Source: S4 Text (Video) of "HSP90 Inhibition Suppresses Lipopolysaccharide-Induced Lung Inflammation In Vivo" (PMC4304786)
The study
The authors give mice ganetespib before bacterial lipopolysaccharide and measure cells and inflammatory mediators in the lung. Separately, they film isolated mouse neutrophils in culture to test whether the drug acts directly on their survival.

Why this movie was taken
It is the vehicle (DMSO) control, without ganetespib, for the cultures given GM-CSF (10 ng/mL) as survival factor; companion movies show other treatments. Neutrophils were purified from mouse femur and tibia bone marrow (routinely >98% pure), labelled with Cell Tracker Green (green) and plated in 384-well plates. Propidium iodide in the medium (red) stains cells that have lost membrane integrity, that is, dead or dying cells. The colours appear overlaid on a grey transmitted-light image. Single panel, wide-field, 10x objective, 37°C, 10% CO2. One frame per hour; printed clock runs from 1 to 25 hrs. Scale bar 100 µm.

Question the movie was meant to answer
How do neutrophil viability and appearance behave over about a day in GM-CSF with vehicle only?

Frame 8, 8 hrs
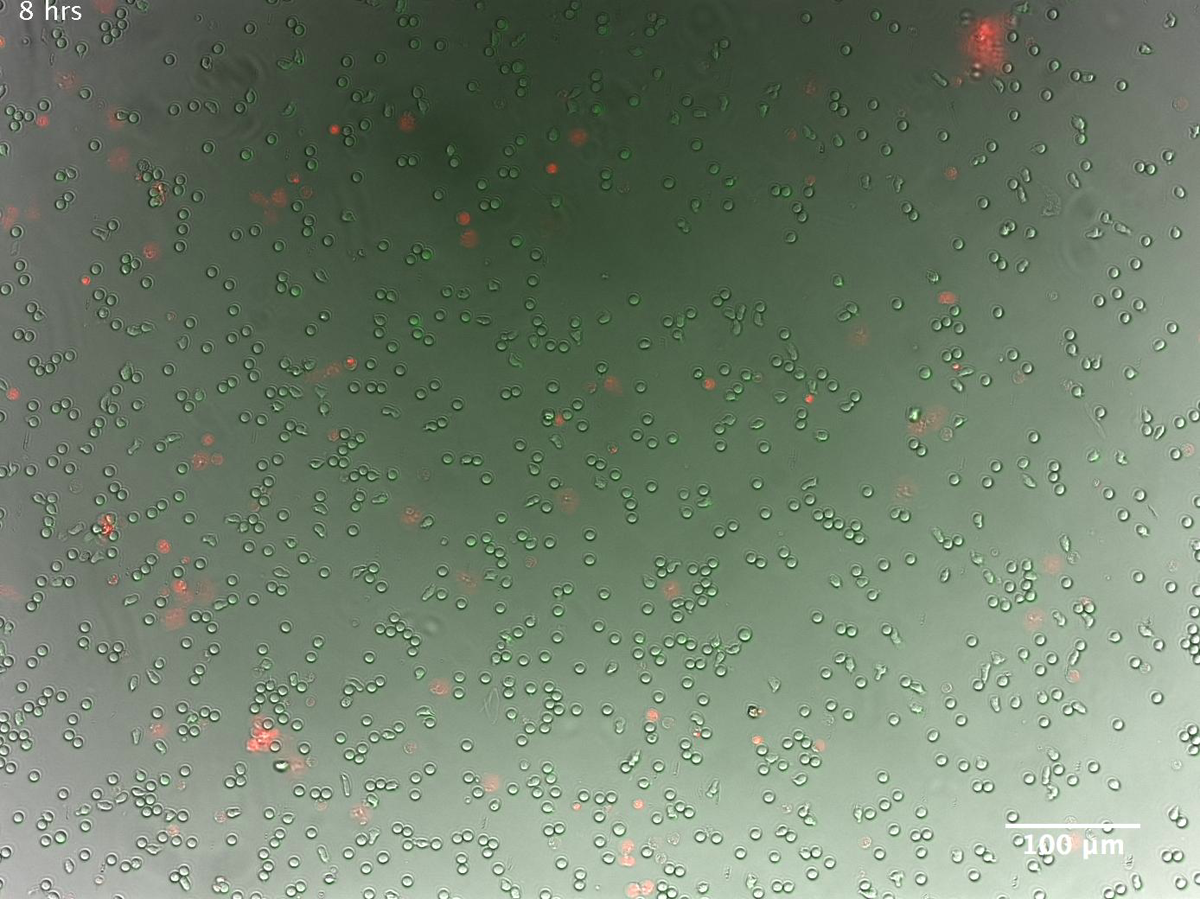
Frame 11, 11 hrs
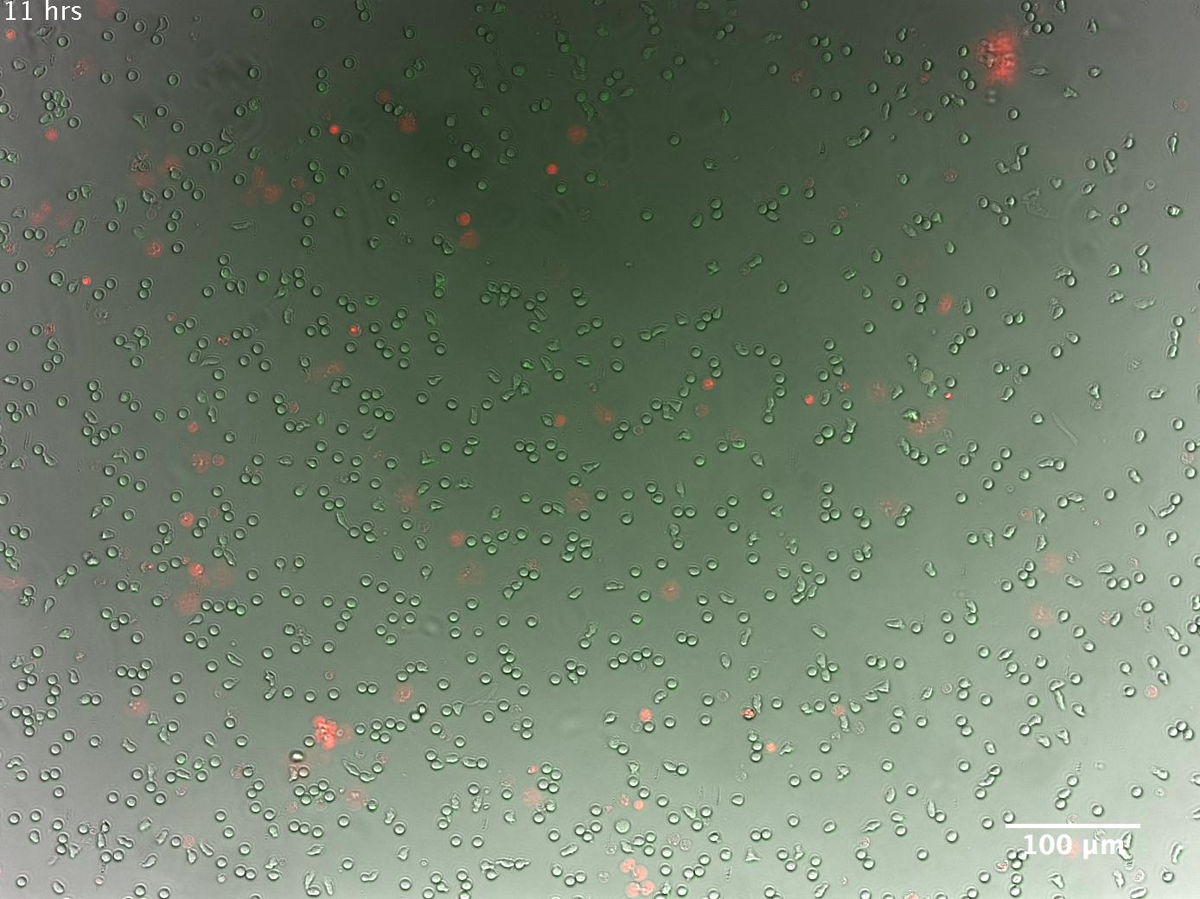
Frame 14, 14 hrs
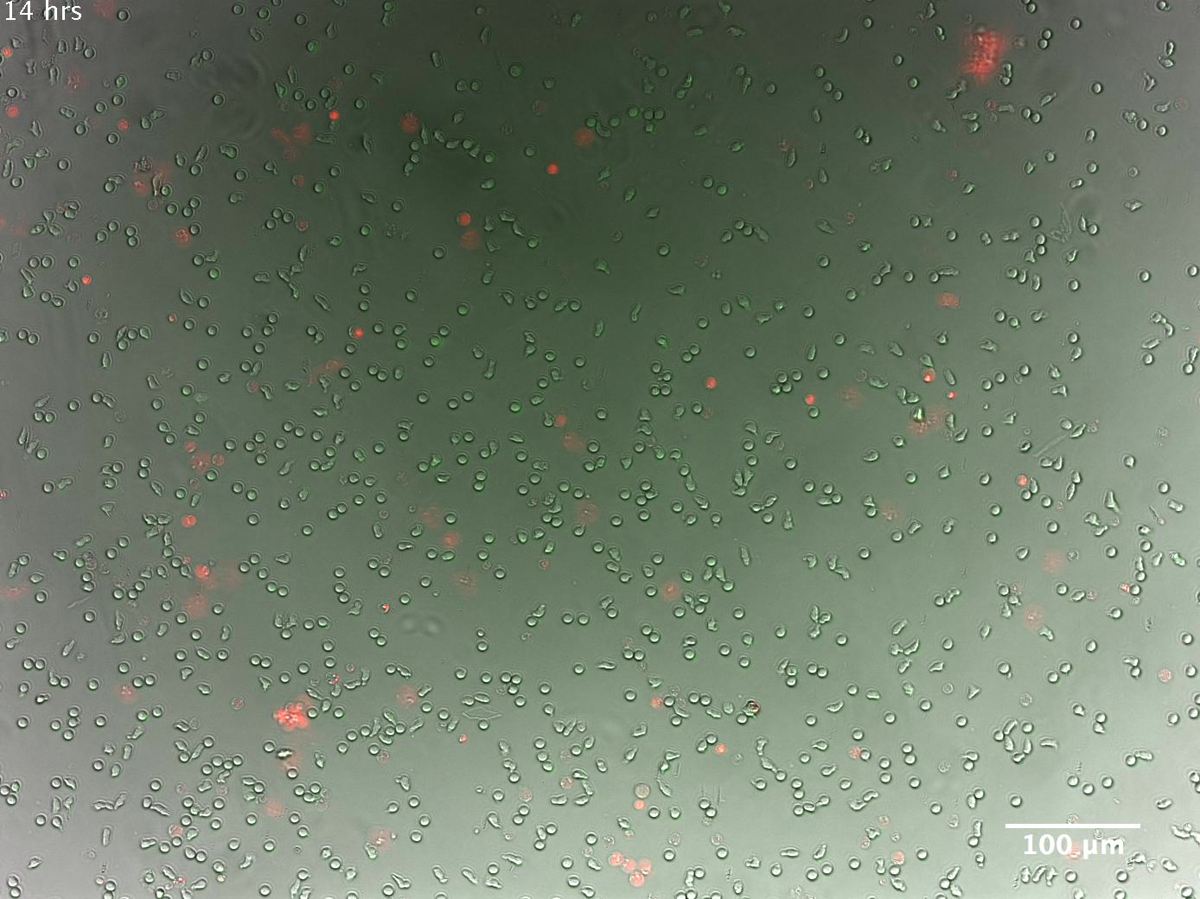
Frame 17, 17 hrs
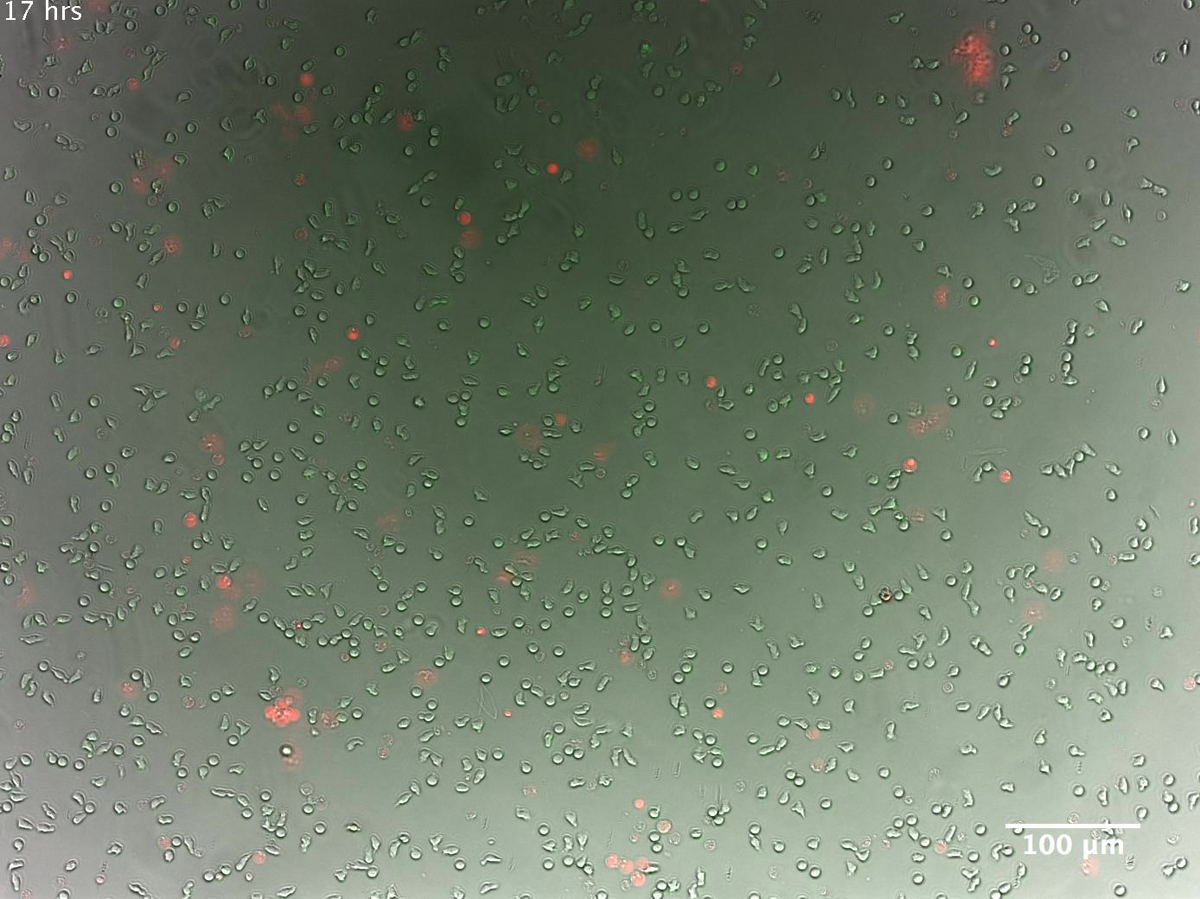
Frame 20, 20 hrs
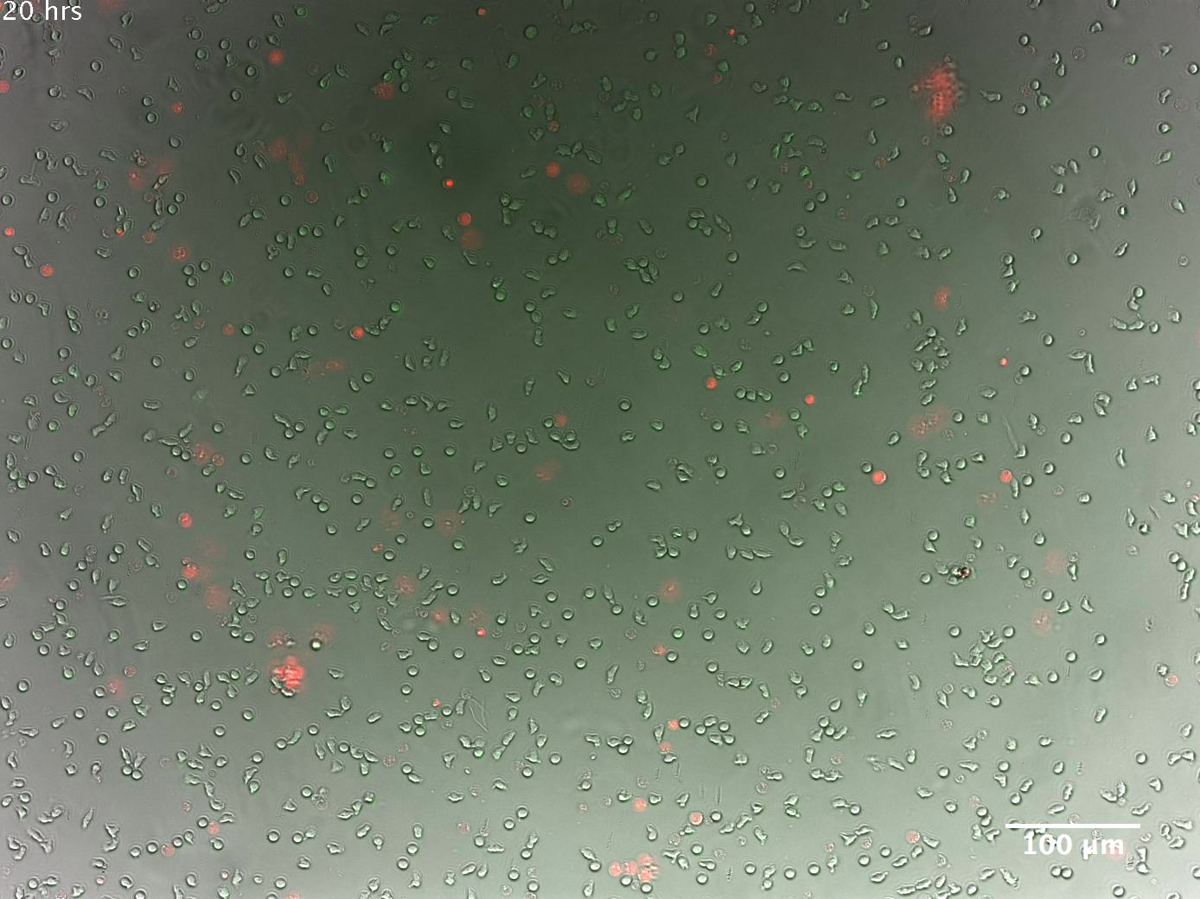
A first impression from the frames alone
A large, thin, spindle- or lens-shaped cell stays in one place and keeps changing outline among the neutrophils. Frames: a faint, propidium iodide-negative outline with pointed ends, roughly three neutrophil diameters long, is visible in nearly every frame from about 7 h. It stays within roughly one neutrophil diameter, but its long axis and corners change from hour to hour (for example flat at 10 h, upright at 12 h, flat at 14 and 22-23 h, tilted at 24 h). It shows no obvious Cell Tracker signal. The notes do not mention it. Inference: a mark on the plastic would not change outline, so this is probably a living, well-spread cell: a contaminating monocyte/macrophage or stromal cell from the marrow, or less likely a fully spread neutrophil. Known: preparations reported as >98% pure can still contain macrophages or stromal cells, and GM-CSF supports monocytes and macrophages. Even rare cells of this kind could clear corpses or secrete survival factors, so they matter for a test of direct drug action on neutrophils.

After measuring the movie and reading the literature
The "shape-changing cell" is a stiff turning flake
What looked like one large living cell changing shape among mouse neutrophils is best read as a thin, transparent, stiff flake or crystal that came into focus between 5 and 6 hours and then mostly just turned round, keeping the same outline.

What could not be tested comes first: the movie has no cell marker, nuclear stain for live cells, polarised light or focal series, so the material of this object cannot be named. The case rests on one object in one movie.

The first reader saw something real. A faint, pointed, see-through outline about 29 um long lies among the neutrophils in 20 of 20 frames from 6 to 25. It shows no propidium iodide or Cell Tracker signal in the 15 frames measured.

The inference of life came from an outline that seemed to change. It mostly does not. A template made only from late frames fits the early frames after turning and shifting, and the reverse holds too: 20 of 20 frames score 0.41-0.79, above every one of 120 random-site fits (maximum 0.33), and the mirror image is always worse. When stretch and shear are allowed, 14 of 20 frames need less than about 5% stretch and 0.10 shear. The same small crossed spur turns with the body. Six frames count against perfect stiffness (7, 8, 10, 11, 20, 23), with scale down to 0.87 and shear up to 0.21. Tilt, contact with cells or direction-dependent contrast would do this, but I did not test which. A cell that spread and retracted should not return to one angular outline hours later. The reader correctly excluded a fixed mark: floor marks stay put while this turns. The missed choice was a stiff loose body.

It is not found in any of frames 1-5, while the same search finds it in 4 of 4 later frames. It is full size when first seen and does not grow. Blurred bodies cross the field in frame 5; that one is this plate settling is a guess. Loose fibres or films occur in this movie and in 3 of 4 companions. This plate itself was found in 0 of 4 companions, three frames each.

Dust, plastic, skin or an ordinary crystal is likeliest. Mouse neutrophils make Ym1, which can crystallise as needles or plates, but nothing here points to it. The rods in the SN-38 well are present in frame 1, before most death, and are probably drug precipitate (inference).

Figure 4B plots only %PI-positive cells, and the passages read mention no such object. One unlabelled flake should not alter that count. This object gives no support to the idea that spread contaminating cells affect the assay; it does not show that such cells are absent. It is an ordinary artefact and scores low.

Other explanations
1. Living spread macrophage, monocyte or stromal cell (about 3%). For: size, PI-negative, persistence, mild distortion in 6 of 20 frames. Against: same angular outline and spur back in frames hours apart, undistorted in 14 of 20; no nucleus or ruffle visible at this resolution; turns as a whole; full size within an hour. Markers not available.
2. Fully spread neutrophil (<1%). Against: same, and no Cell Tracker excess, though label is weak late in the movie.
3. Mark on the plastic (<1%). Against: absent in 5 of 5 early frames; turns while floor marks stay.
4. Focus or compression illusion (<1%). Against: same detailed outline at many angles in 20 of 20 frames.
5. Within the non-living class (judgement, not measurement): dust, plastic or skin flake (about 60%), salt, lipid or other medium crystal (about 30%), mouse Ym1 protein crystal (about 4%). The S3 rods do not support Ym1: they are there in frame 1, before most death, in the well with 10 uM SN-38, and are more likely drug precipitate (inference).

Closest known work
Nearest opened: PMC10945506 (passages): mouse Ym1 protein crystals, from needles to rectangular plates; neutrophils make Ym1. Same: angular plates in a mouse myeloid setting. Different: in vivo lung or recombinant crystals proven by X-ray; here one object of unknown material in culture. It cites Harbord 2002 (Ym1 as neutrophil granule protein that crystallises in p47phox-deficient mice), not opened.
PMC9366555 (passages): Ym1 in immature marrow neutrophils; needle crystals in marrow macrophages of ddY mice. Different: needles inside cells, disease model.
PMC12143567 (abstract only): glabridin in DMSO crystallises on meeting medium; bears on the S3 rods only.
What is left as new: nothing of biological weight. Searches 28 and 30 found no paper on an inert flake in neutrophil cultures, but two searches do not show absence.

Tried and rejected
First superposition (0.36-0.85) was not fully independent because aligned frames fed the template; replaced by the split early/late test with stretch, shear, mirror, random-site and synthetic-deformation controls. Rejected: the S3 rods as the same object or as a product of death. Also done: colour excess (15), full-field search (16), visual search of companions (17, 18, 26), floor-mark control (32), nucleus and ruffle check by eye (33). Not done: cause of turning, systematic count of loose debris, companion frames other than 4, 12 and 22 in the template search.

